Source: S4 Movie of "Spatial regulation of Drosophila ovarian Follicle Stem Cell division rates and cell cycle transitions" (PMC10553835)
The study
The authors measure how often FSCs divide at different positions along the germarium (the front end of an ovariole), using cell-cycle reporters, dilution of a stable histone label and live imaging. FSCs lie in three rings: layer 1 is the most posterior, then layer 2, then layer 3; region 2a escort cells lie just anterior to them.

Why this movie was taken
It belongs to the H2B-RFP experiments. Adult flies made H2B-RFP at 29C, then spent 16 days at 18C, where production is off and the label dilutes with division. Differing RFP levels help assign starting layers and follow individual cells. ubi-GFP (green) marks all nuclei; H2B-RFP is red, so cells with both look yellow to orange. No mutant or drug treatment is described. The germarium was dissected, embedded in Matrigel and filmed by confocal microscopy. The white arrow follows one FSC that starts in layer 2. Single panel; one image about every 9 min, clock in hours:min, 00:00 to 03:29. No scale bar in the frames.

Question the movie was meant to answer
Does the marked FSC keep or change its position along the germarium over a few hours, and if it changes, in which direction?

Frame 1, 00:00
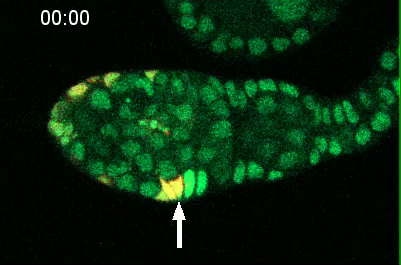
The germarium is a small egg-chamber factory, with germline cysts passing from its rounded anterior end toward the posterior, where a stage 1-like cyst here is already surrounded by follicle cells and followed by stalk cells. Quiescent escort cells line the anterior wall and support young cysts. Behind them, FSCs sit in three rings; from other work, layer 1 FSCs divide fastest and supply follicle cells, while more anterior FSCs divide more slowly and can give rise to escort cells (PMC7695452). No fixed asymmetric division sets these fates, so an FSC's position matters, and the movie asks whether that position can change within hours.

Ubi-GFP shows every nucleus, whereas H2B-RFP acts as a division record after 16 days of chase. Nuclei along the anterior tip and wall, probably mostly escort cells, still carry RFP, as expected if they rarely divide. Follicle cells show almost none. Germline nuclei lack it too, but may never have made it if the driver was somatic, so their lack of RFP is not a division record. The marked FSC, in layer 2, belongs to a tight cluster of RFP-retaining nuclei, so these cells have probably cycled little. Directly posterior are two tall, RFP-poor nuclei: the nearer keeps a trace, roughly a fifth of the marked cell's RFP relative to GFP, and the farther has none above the follicle cells. The nearer is probably a layer 1 FSC and the farther another layer 1 FSC or an early follicle cell. This stepwise dilution makes the marked cell's starting place easy to follow.

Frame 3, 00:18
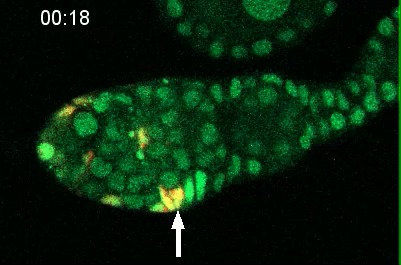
The marked FSC holds its layer 2 position over these 18 minutes. It still sits directly anterior to the two tall RFP-poor nuclei, about one nuclear width from the nearer one, which keeps a trace of label, and it stays posterior to its RFP-retaining neighbours; none of them has swapped order. The whole germarium has tilted and come into a slightly different focal plane, so position has to be judged against neighbouring cells.

The RFP-retaining group now resolves better into two tall nuclei and a flatter, wedge-shaped one at its anterior edge. Their inner ends rise on either side of a round, probably germline, nucleus, which suggests that these cells are squeezed between a cyst and the wall; a moving FSC would have to work its way through that tight space. The nuclei keep smooth outlines with no condensed chromosomes, so there is no sign of mitosis.

Deeper inside, a thin RFP-retaining nucleus lies wedged between cysts, probably an escort cell; its changing appearance is more likely a shift of plane than migration.

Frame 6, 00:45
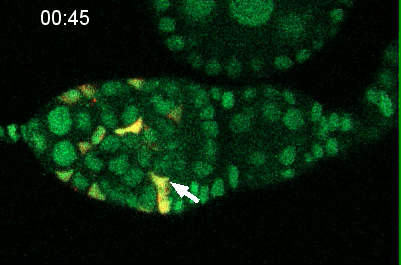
The marked FSC has begun to move, mainly inward along its neighbour but also forward relative to the cells behind it. At 00:27 its nucleus still stood side by side with the next RFP-retaining nucleus, about one nuclear width posterior to it. By 00:36 it had slid toward the germline, and by 00:45 it sits on the inner end of that neighbour, level with it along the germarium, while the neighbour stays at the wall. Its posterior place in the pair has therefore been lost within about 18 minutes. A nucleus with a trace of RFP, probably the same near posterior neighbour as before, is now nearly two nuclear widths behind it instead of one, which supports real forward movement.

The nucleus changes from a column to a bent, flared shape, as if it is being squeezed between the neighbour and the adjacent cysts. Only nuclei are labelled, so the cell may still touch the wall, and nuclear displacement alone does not prove a change of layer. No condensed chromosomes appear, so division is not driving the move.

The section now passes through the terminal filament and two large, probable germline stem cell nuclei. Most of that plane shift came between 00:18 and 00:27, before the slide, although the posterior neighbours keep changing appearance, so some drift continues.

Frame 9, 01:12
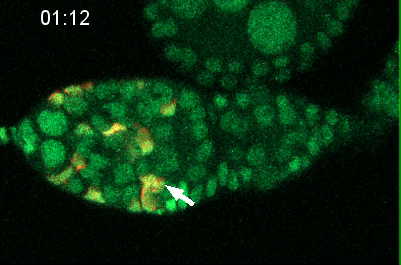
The marked FSC keeps the inner position it reached by 00:45 and has not yet clearly passed its neighbour. A narrow waist at 00:54 separates the two nuclei, confirming that two cells are stacked between wall and germline. By 01:03 the marked nucleus leans anteriorly over its partner, but at 01:12 it spans both sides of the partner's inner end. It is therefore changing shape more than advancing, probably because the cysts and neighbouring somatic cells leave little room.

The neighbour stays at the wall, and at 01:12 it looks broader and extends posteriorly, toward the RFP-poor nuclei. It may be spreading into the space the marked FSC left, which would help the pair exchange order; an overlapping nucleus in this plane could give the same picture. Neither nucleus shows condensed chromosomes.

Another RFP-retaining nucleus, probably an escort cell, becomes prominent between cysts at 00:54. The sectioned plane is also drifting, so its appearance is not good evidence of migration.

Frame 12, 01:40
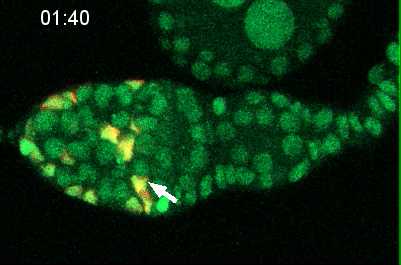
The marked FSC is now exchanging order with its neighbour, though the swap is incomplete. The pair forms an oblique column by 01:21, with the marked nucleus at the inner, more anterior end and its partner's end lying posteriorly at the wall. At 01:31 a boundary separates them. By 01:40 the marked nucleus is broad toward the germline and tapers toward its partner, which is reduced to a narrow profile beside a nucleus with only a trace of RFP. The FSC leads its partner by at most about half a nuclear width, and its nucleus stays as far from the wall as before, so it is advancing along the inner side rather than returning to the wall. The partner, meanwhile, lies about one nuclear width ahead of the trace-RFP nucleus, much as the FSC did at the start, so it probably now holds the FSC's former place.

The partner's broad shape at 01:12 was gone by 01:21, so sustained spreading into vacated space looks unlikely; overlap or brief deformation fits better. Neither nucleus shows condensed chromosomes, so movement without division remains the best reading.

Large germline nuclei at the tip have left the plane and the stalk has entered it, so the converging RFP-retaining cells between cysts, probably escort cells, need not have migrated.

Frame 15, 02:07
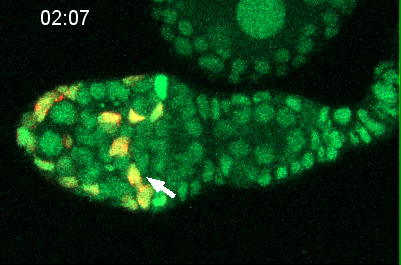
The marked FSC is now anterior to its former neighbour by most of a nuclear width and still farther from the wall, so in this frame the two have largely exchanged order along the germarium. Their nuclei lie obliquely at 01:49, merge into one long column at 01:58, probably through overlap in the section, and by 02:07 are two nuclei joined only at a narrow contact. The marked nucleus has become a compact oval, as if it is less squeezed. Its partner has regained its width and fills the wall position between the trace-RFP nucleus behind and the next RFP-retaining wall cell in front. That leaves no visible gap at the wall, so the FSC is moving forward along an inner route beside the cysts. It lies about two nuclear widths ahead of the trace-RFP nucleus, twice the starting distance, but has not clearly passed the next RFP-retaining wall cell. Neither nucleus shows condensed chromosomes.

Near the opposite wall, RFP-retaining nuclei, one curved around a probable germline nucleus, also border a bright GFP-only nucleus. This probably shows another part of the same ring-like boundary entering the plane rather than migration.

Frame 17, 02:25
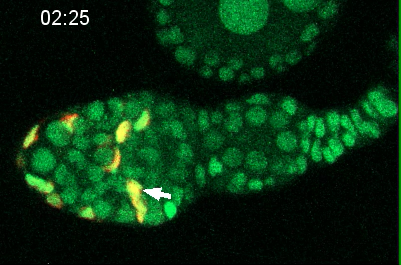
The marked FSC keeps its inner position beside the cysts, with no further advance; its lead over the partner shrinks to roughly half of what it was at 02:07. At 02:16 its nucleus is drawn to a fine point at the inner end, almost meeting the next RFP-retaining nucleus between cysts, so it is probably being squeezed into a narrow cleft. By 02:25 this end is blunt and broad, and the former neighbour runs from it to the wall as a thinner tail. With the germarium tilted, the pair now lies almost straight across its long axis. The displacement is clearly inward and the FSC remains ahead of its partner, but the size of that lead depends on shape and section from frame to frame. Neither nucleus shows condensed chromosomes.

At 02:16 RFP-retaining nuclei form an oblique row across the germarium, as expected for somatic cells threading between cysts. The plane then shifts: the RFP-retaining wall cell just anterior to the pair disappears, the trace-RFP nucleus behind the pair fades, and a bright nucleus without RFP comes in farther posterior, so none of these changes need reflect migration.

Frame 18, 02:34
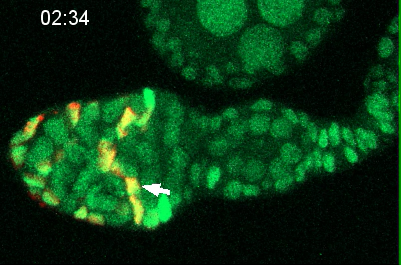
The marked FSC stays stacked on the inner side of its former neighbour and gains no clear anterior ground, staying about as far ahead of the RFP-poor nuclei behind it. A narrow waist again separates the pair, confirming two nuclei, with the partner still reaching the wall. The marked nucleus is now compact, and a thin RFP-retaining strand runs from its anterior, inner end to the next RFP-retaining nuclei between cysts. H2B marks chromatin, so the strand is probably a thin nucleus squeezed between these cells, or a drawn-out nuclear lobe of one of them, rather than a cytoplasmic process. It shows that a narrow cleft between cysts lies just ahead of the FSC and already holds somatic chromatin. Neither nucleus shows condensed chromosomes.

RFP-retaining nuclei now span the germarium obliquely, with bright GFP-only nuclei just posterior at both walls, each beside a paler nucleus that keeps some RFP, consistent with a slow-to-fast cycling boundary around the ring. The plane has shifted again, so newly visible wall and stalk nuclei need not have moved.

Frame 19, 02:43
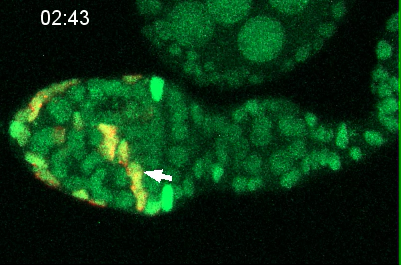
The marked FSC holds its place on the inner side of its former neighbour and gains no clear anterior ground, keeping about the same spacing from the RFP-poor nuclei behind. The waist between the pair has blurred, so the two nuclei read as one slightly bent column reaching the wall. They are probably pressed together or overlapping in this section, since two nuclei were distinct nine minutes ago. Neither shows condensed chromosomes.

The strand seen at 02:34 now resolves into a small, spindle-shaped RFP-retaining nucleus between the marked FSC and the larger one deeper among the cysts, with a thin RFP-rich link still running toward the FSC. A separate, squeezed somatic cell therefore fits better than a lobe of the FSC, and the cleft ahead is probably already occupied. That crowding could help explain the stalled advance.

The RFP-retaining nucleus near the opposite wall has left the plane and flattened anterior wall nuclei, probably escort cells, have come in, so neither change shows migration.

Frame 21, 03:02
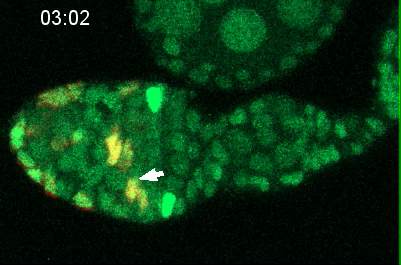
The marked FSC now lies on the anterior side of its former neighbour, so the pair's order is the reverse of that at 00:27, when the FSC was the posterior one. At 02:52 the two nuclei were still stacked inward from the wall, joined by a narrow waist. By 03:02 the FSC nucleus is shorter and broader, and the partner's thinner nucleus slants away posteriorly beside its outer end. The FSC's lead is now close to one nuclear width, up from about half a width at 02:34 to 02:52, so it is probably gaining ground again. Its nucleus also looks closer to the wall, but the partner no longer reaches the wall and its paler, trace-RFP neighbour is missing, so the section has shifted and this is weak evidence that the FSC turned outward.

The spindle-shaped nucleus now sits beside the larger RFP-retaining nucleus among the cysts, and its link to the FSC has gone by 02:52. A lasting block in that cleft therefore looks less likely. Neither nucleus of the pair shows condensed chromosomes.

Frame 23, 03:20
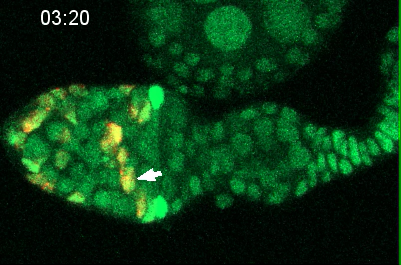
The marked FSC has gained more anterior ground and lies deeper among the cysts. At 03:11 it still nearly touched its former neighbour and kept the lead of close to one nuclear width seen at 03:02, with an RFP-retaining wall nucleus appearing outside and anterior to it. By 03:20 its lead is slightly more than a nuclear width, the largest so far, and the pair is separated in this section by a gap with little RFP, into which the partner's dim inner end still reaches. The partner stands at the wall against the paler, trace-RFP nucleus, about one nuclear width ahead of it, as the FSC did at the start; the FSC is now about two widths ahead. The two cells have therefore exchanged order, and the FSC has gone inward rather than returning to the wall. Its nucleus joins an oblique chain with the small and larger RFP-retaining nuclei between cysts, so it has probably entered the cleft they occupy. Which layer it now belongs to cannot be read from one plane. Neither nucleus shows condensed chromosomes.

The plane has shifted again, bringing in RFP-retaining nuclei at the opposite wall and the stalk's stacked, flattened nuclei; these need not have moved.

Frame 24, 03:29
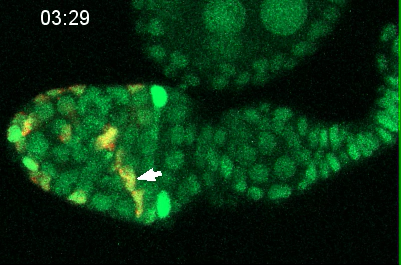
The marked FSC ends the movie on the inner, anterior side of its former neighbour, leading it by about one nuclear width, and it does not return to its starting place. The RFP-poor gap has closed: the partner's nucleus now flares at its inner end, nearly touching the FSC, and tapers to the wall, so the pair had not lastingly separated. The FSC nucleus slants anteriorly toward the thin RFP-retaining nucleus ahead, so these cells probably share one oblique cleft between cysts. The wider space beside the bright GFP-only nucleus mostly reflects its paler, trace-RFP companion fading from the plane.

Over 3.5 hours, the FSC went from one nuclear width behind its neighbour to about one width ahead. It moved quickly inward from 00:27 to 00:45, advanced haltingly until about 02:52, and then increased its lead. Its distance from the nearest trace-RFP nucleus behind roughly doubled, and its partner now holds the place it left. Neither nucleus showed condensed chromosomes, so FSC order can change without division. This fits a move from layer 2 toward layer 3, but nuclei in one drifting plane cannot prove a full layer change or show its cause.

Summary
The germarium carries germline cysts posteriorly while somatic cells along its wall and between cysts support and then enclose them. FSCs occupy the boundary, and from other work their layer influences division rate and whether they yield follicle or escort cells (PMC7695452). Here, RFP-retaining, probably slow-cycling cells lie directly anterior to RFP-poor nuclei: the nearest keeps a trace of H2B-RFP, and those behind it have none.

At 00:00 the marked layer 2 FSC was in the RFP-retaining cluster, about one nuclear width anterior to the trace-RFP nucleus. From 00:27 to 00:45 its nucleus slid inward along its anterior neighbour, reaching that neighbour's inner end and losing its posterior place. It then advanced haltingly and changed shape repeatedly, probably squeezed between cysts and somatic cells, with the pair stacked inward from the wall and the FSC usually leading by half a nuclear width or less. From 03:02 its lead rose to about one nuclear width and stayed there; the full separation at 03:20 did not last. At 03:29 the FSC remained inward and anterior of its partner, in an oblique chain of RFP-retaining nuclei. Neither nucleus visibly entered mitosis.

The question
The marked FSC changed position, moving inward and anteriorly. It began one nuclear width posterior to its neighbour (00:00, 00:27), reached that neighbour's inner end by 00:45, and finished about one width anterior to it (03:29), a relative shift of about two widths. Its distance from the nearest trace-RFP nucleus behind, probably the same cell throughout, roughly doubled, while the neighbour came to lie where the FSC had been. It did not return to its starting place.

The movie answers the question for this cell, with one limit. The exchange of order is well supported, and it fits movement from layer 2 toward layer 3. A complete layer change is not proven: the FSC has not clearly passed the next RFP-retaining wall cell, the germarium tilts, the section drifts, and only nuclei are labelled. One cell also cannot show how often FSCs move or whether anterior movement is favoured; companion movies from the same study show FSCs exchanging order in the posterior direction too.

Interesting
1. The FSC went around its neighbour's inner end rather than forward along the wall, quickly and then haltingly. In two companion movies, FSC nuclei also pass one another stacked inward from the wall, so this may be a common route. Gaps between cysts may set its timing. The inward slide is fairly certain; the cause is a guess. Membrane labelling, 3D imaging and perturbed adhesion or myosin could test it.

2. Very bright GFP-only nuclei sit at both walls just behind the RFP-retaining cells (02:43, 03:29), and a paler nucleus with a trace of RFP sits between at the marked cell's wall. They could be layer 1 FSCs or early follicle cells with more ubi-GFP, or compact or G2 nuclei. Their brightness is clear but partly saturated, so it cannot be ranked; its meaning is uncertain. Fas3 staining, FUCCI reporters and DNA measurement would help separate these possibilities.

3. RFP-retaining nuclei form an oblique chain between cysts. FSCs and escort cells might share a path or contacts there. The alignment recurs, but the section could exaggerate it, so my confidence is low to moderate. Membrane-labelled clones and z-stacks could identify the cells and show whether others use that path.

